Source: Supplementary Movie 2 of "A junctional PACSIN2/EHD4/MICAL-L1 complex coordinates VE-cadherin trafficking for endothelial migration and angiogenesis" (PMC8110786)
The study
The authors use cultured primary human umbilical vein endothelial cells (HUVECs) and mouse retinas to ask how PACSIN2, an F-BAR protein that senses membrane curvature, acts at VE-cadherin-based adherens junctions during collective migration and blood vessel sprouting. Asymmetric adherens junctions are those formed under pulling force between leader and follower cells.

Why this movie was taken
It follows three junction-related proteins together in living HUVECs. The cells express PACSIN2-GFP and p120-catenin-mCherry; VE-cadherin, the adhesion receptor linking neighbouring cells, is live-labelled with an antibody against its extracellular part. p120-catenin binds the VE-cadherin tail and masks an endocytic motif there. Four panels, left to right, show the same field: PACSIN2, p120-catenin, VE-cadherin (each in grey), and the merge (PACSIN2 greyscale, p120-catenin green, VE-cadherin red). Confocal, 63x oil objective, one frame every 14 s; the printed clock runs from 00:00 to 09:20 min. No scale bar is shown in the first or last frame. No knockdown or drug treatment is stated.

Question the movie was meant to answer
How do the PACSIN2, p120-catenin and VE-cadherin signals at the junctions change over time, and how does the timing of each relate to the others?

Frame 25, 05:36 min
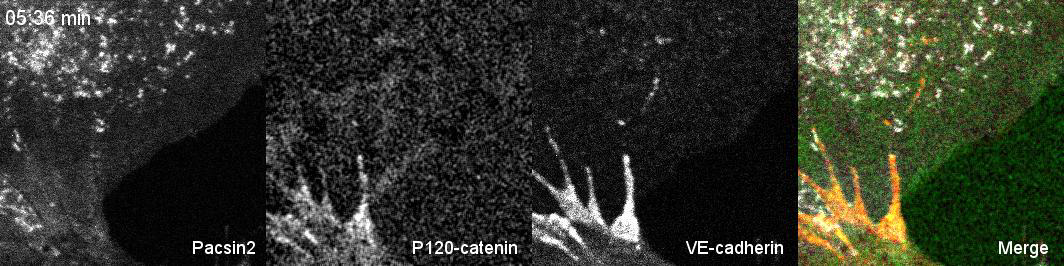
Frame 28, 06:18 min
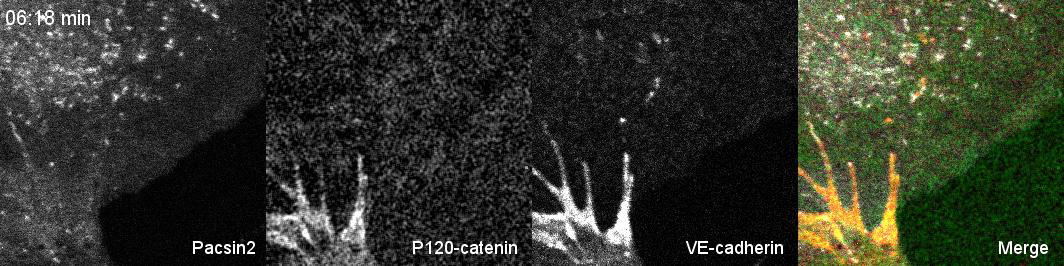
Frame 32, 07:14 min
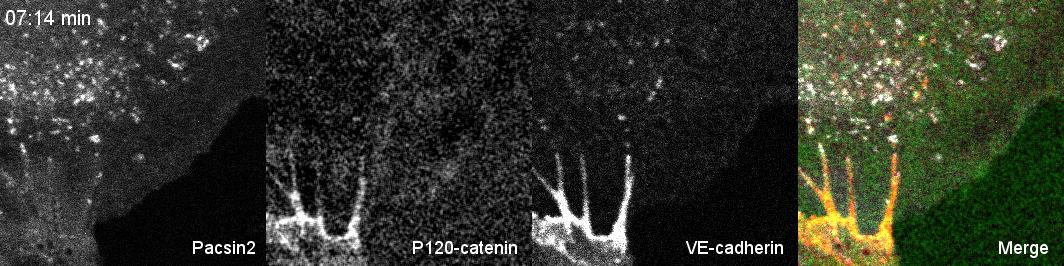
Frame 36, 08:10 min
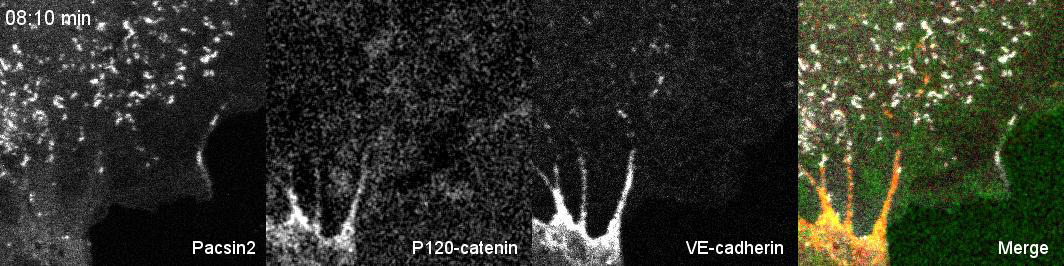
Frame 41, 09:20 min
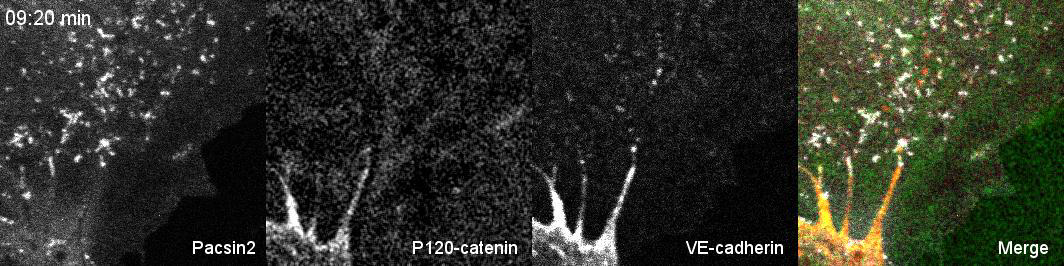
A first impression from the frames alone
PACSIN2 arc on a junction-free inward fold collapses into a ring-like group within one frame. Seen: a PACSIN2 cluster at 07:42 lengthens into an arc along the notch at 07:56-08:10 with no clear VE-cadherin or p120, then becomes a group of ring-like spots by 08:24 as the edge refills. Known: F-BAR proteins bind curved membrane and take part in endocytic tubule and vesicle formation. Inference: a folding edge may be taken in as macropinosomes or large endocytic carriers, with PACSIN2 on their membrane. This would separate PACSIN2 recruitment from the adhesion complex.

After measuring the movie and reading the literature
Membrane-bending protein lines one retracting cell edge
In one filmed episode PACSIN2, a protein that binds bent membrane, newly lined an inward bay in a cell's free edge while VE-cadherin there did not rise; a VE-cadherin spot followed beside it, and whether bending caused this or anything was swallowed is untested.

First, what is missing. Nothing in this movie reports fluid or general membrane, and no F-BAR mutant was filmed, so neither uptake nor curvature as a cause can be tested. The tests I could run on rings and on concavity came out against the first reader: no closed ring in frame 37, and strongly retracting edge with and without PACSIN2 is equally concave.

What is seen is one episode. Away from the large VE-cadherin fingers, PACSIN2 collects at the right free edge in frame 34, lines an inward bay in 35-36, and becomes spots in 37 and a rod at a notch in 38-39. The arc is about 4.5 times cytoplasm. It is not an older cluster that the edge ran into: at most 5% of its pixels had bright PACSIN2 nearby one frame earlier.

In 2 of 2 arc frames neither VE-cadherin nor p120 rises under it. The VE-cadherin panel proved to lag by about 8 s despite the shared clock, but the arc lay inside the VE-cadherin outline both before and after, without enrichment. In frame 37 the outline had left half of the PACSIN2 spots, so their co-localisation cannot be judged. A VE-cadherin spot then appears beside the fold and one is seen nearby to the end, overlapping a PACSIN2 rod in 38-39. This undoes a lasting separation from VE-cadherin. I saw no clear new spot at the other five edge episodes.

Does PACSIN2 mark retraction? Positive stretches are 5 of 47 and 6 of 83 when retracting, 2 of 108 when static, 0 of 110 when protruding. Six episodes retracted more than chance, p 0.0125, but I chose them after looking. Against this, pooled bright PACSIN2 in newly retracted margin was lower than at the same pixels a frame before (265 against 413), so uncovered interior spots or persisting clusters may contribute.

I favour transient recruitment to folding or retracting free membrane (about 0.45); uptake and ruffling each stay near 0.2. The paper's passages, Figs. 3, 4 and 8 and Supplementary Fig. 3a deal with junctions, and the stills end before this event. BAR-domain recruitment to retracting lamellipodia is known for ArhGAP44, and pacsin2 follows junction rears in HUVECs through its F-BAR domain. Left as new is one PACSIN2 arc at a free edge. A membrane marker, fluid dye, fast z-stacks and the R50D mutant would decide.

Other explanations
(1) Macropinosome or large carrier taken in: about 0.2. For: arc gives way to spots in one frame; a VE-cadherin spot then lies 7-21 px inside the outline through 41. Against: no closed ring, 14 s sampling, no z-stack, no fluid marker; the depth may come from the edge moving out; 1 episode.
(2) Ruffle or doubled membrane: about 0.2. For: in frame 39 all three signals rise (PACSIN2 118/34, VE-cadherin 35.5/22.8, p120 64/34). Against for the arc: PACSIN2 alone rises in 35-36. No general membrane marker.
(3) PACSIN2-GFP clusters, increasing through the movie, meeting or uncovered by the moving edge: about 0.15. For: pooled 265 against 413. Against for the arc: 0-5% of its pixels had bright PACSIN2 nearby before.
(4) Panel timing: shown (0.6 frame). It makes frame-37 co-localisation unreadable but does not create the arc.
(5) Bleed-through: unlikely for p120 (interior correlation -0.16 to 0.11); VE-cadherin interior correlation 0.18-0.29, yet the arc shows no VE-cadherin rise.

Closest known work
Nearest opened: PMC4381785 (passages). ArhGAP44 and its N-BAR domain are enriched at inward membrane made by retracting lamellipodia in neurons, 15 s frames, with a cytosolic reference. Same: BAR protein at retracting free edge. Differs: protein, cell, lamellipodia induced by Rac activation. Left as new: PACSIN2 in HUVEC, 1 arc, and a following VE-cadherin spot.
PMC4947187 (opened, passages): pacsin2 at trailing ends of tensile HUVEC junctions, lost with the R50D F-BAR mutant. Same protein and cells; differs: junctional.
PMC10499897 (opened, passages): Snx33 prefers inward-curved membrane and limits actin. Different protein.
PMC10281519 (opened, passages): pacsin 2 controls N-cadherin internalisation; no free-edge arc found in the passages.
Not opened, abstracts only: PMC9282494, PMC9700719 (PACSIN2 at caveolae); PMC8355319, PMC8236918 (macropinosome formation). de Kreuk 2011 (PACSIN2, Rac1, spreading) seen only as a reference.

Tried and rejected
Closed rings: not found. Simultaneous panels: rejected by the 0.6-frame lag. Persistent absence of VE-cadherin: rejected from frame 37. Retraction sufficient: rejected, 42 of 47 negative. Concavity as predictor: not supported in strongly retracting stretches. VE-cadherin spot as a regular follower: not supported, 1 of 6 episodes. Pooled new PACSIN2 at retracting margin: came out against, 265 now and 413 before. Pre-existing spots explaining the arc: rejected, 0-5%. Repeated frames: none, successive differences above 15. EHD4 movie: viewed, not quantified. Ten searches, no direct match for PACSIN2 at free-edge folds.

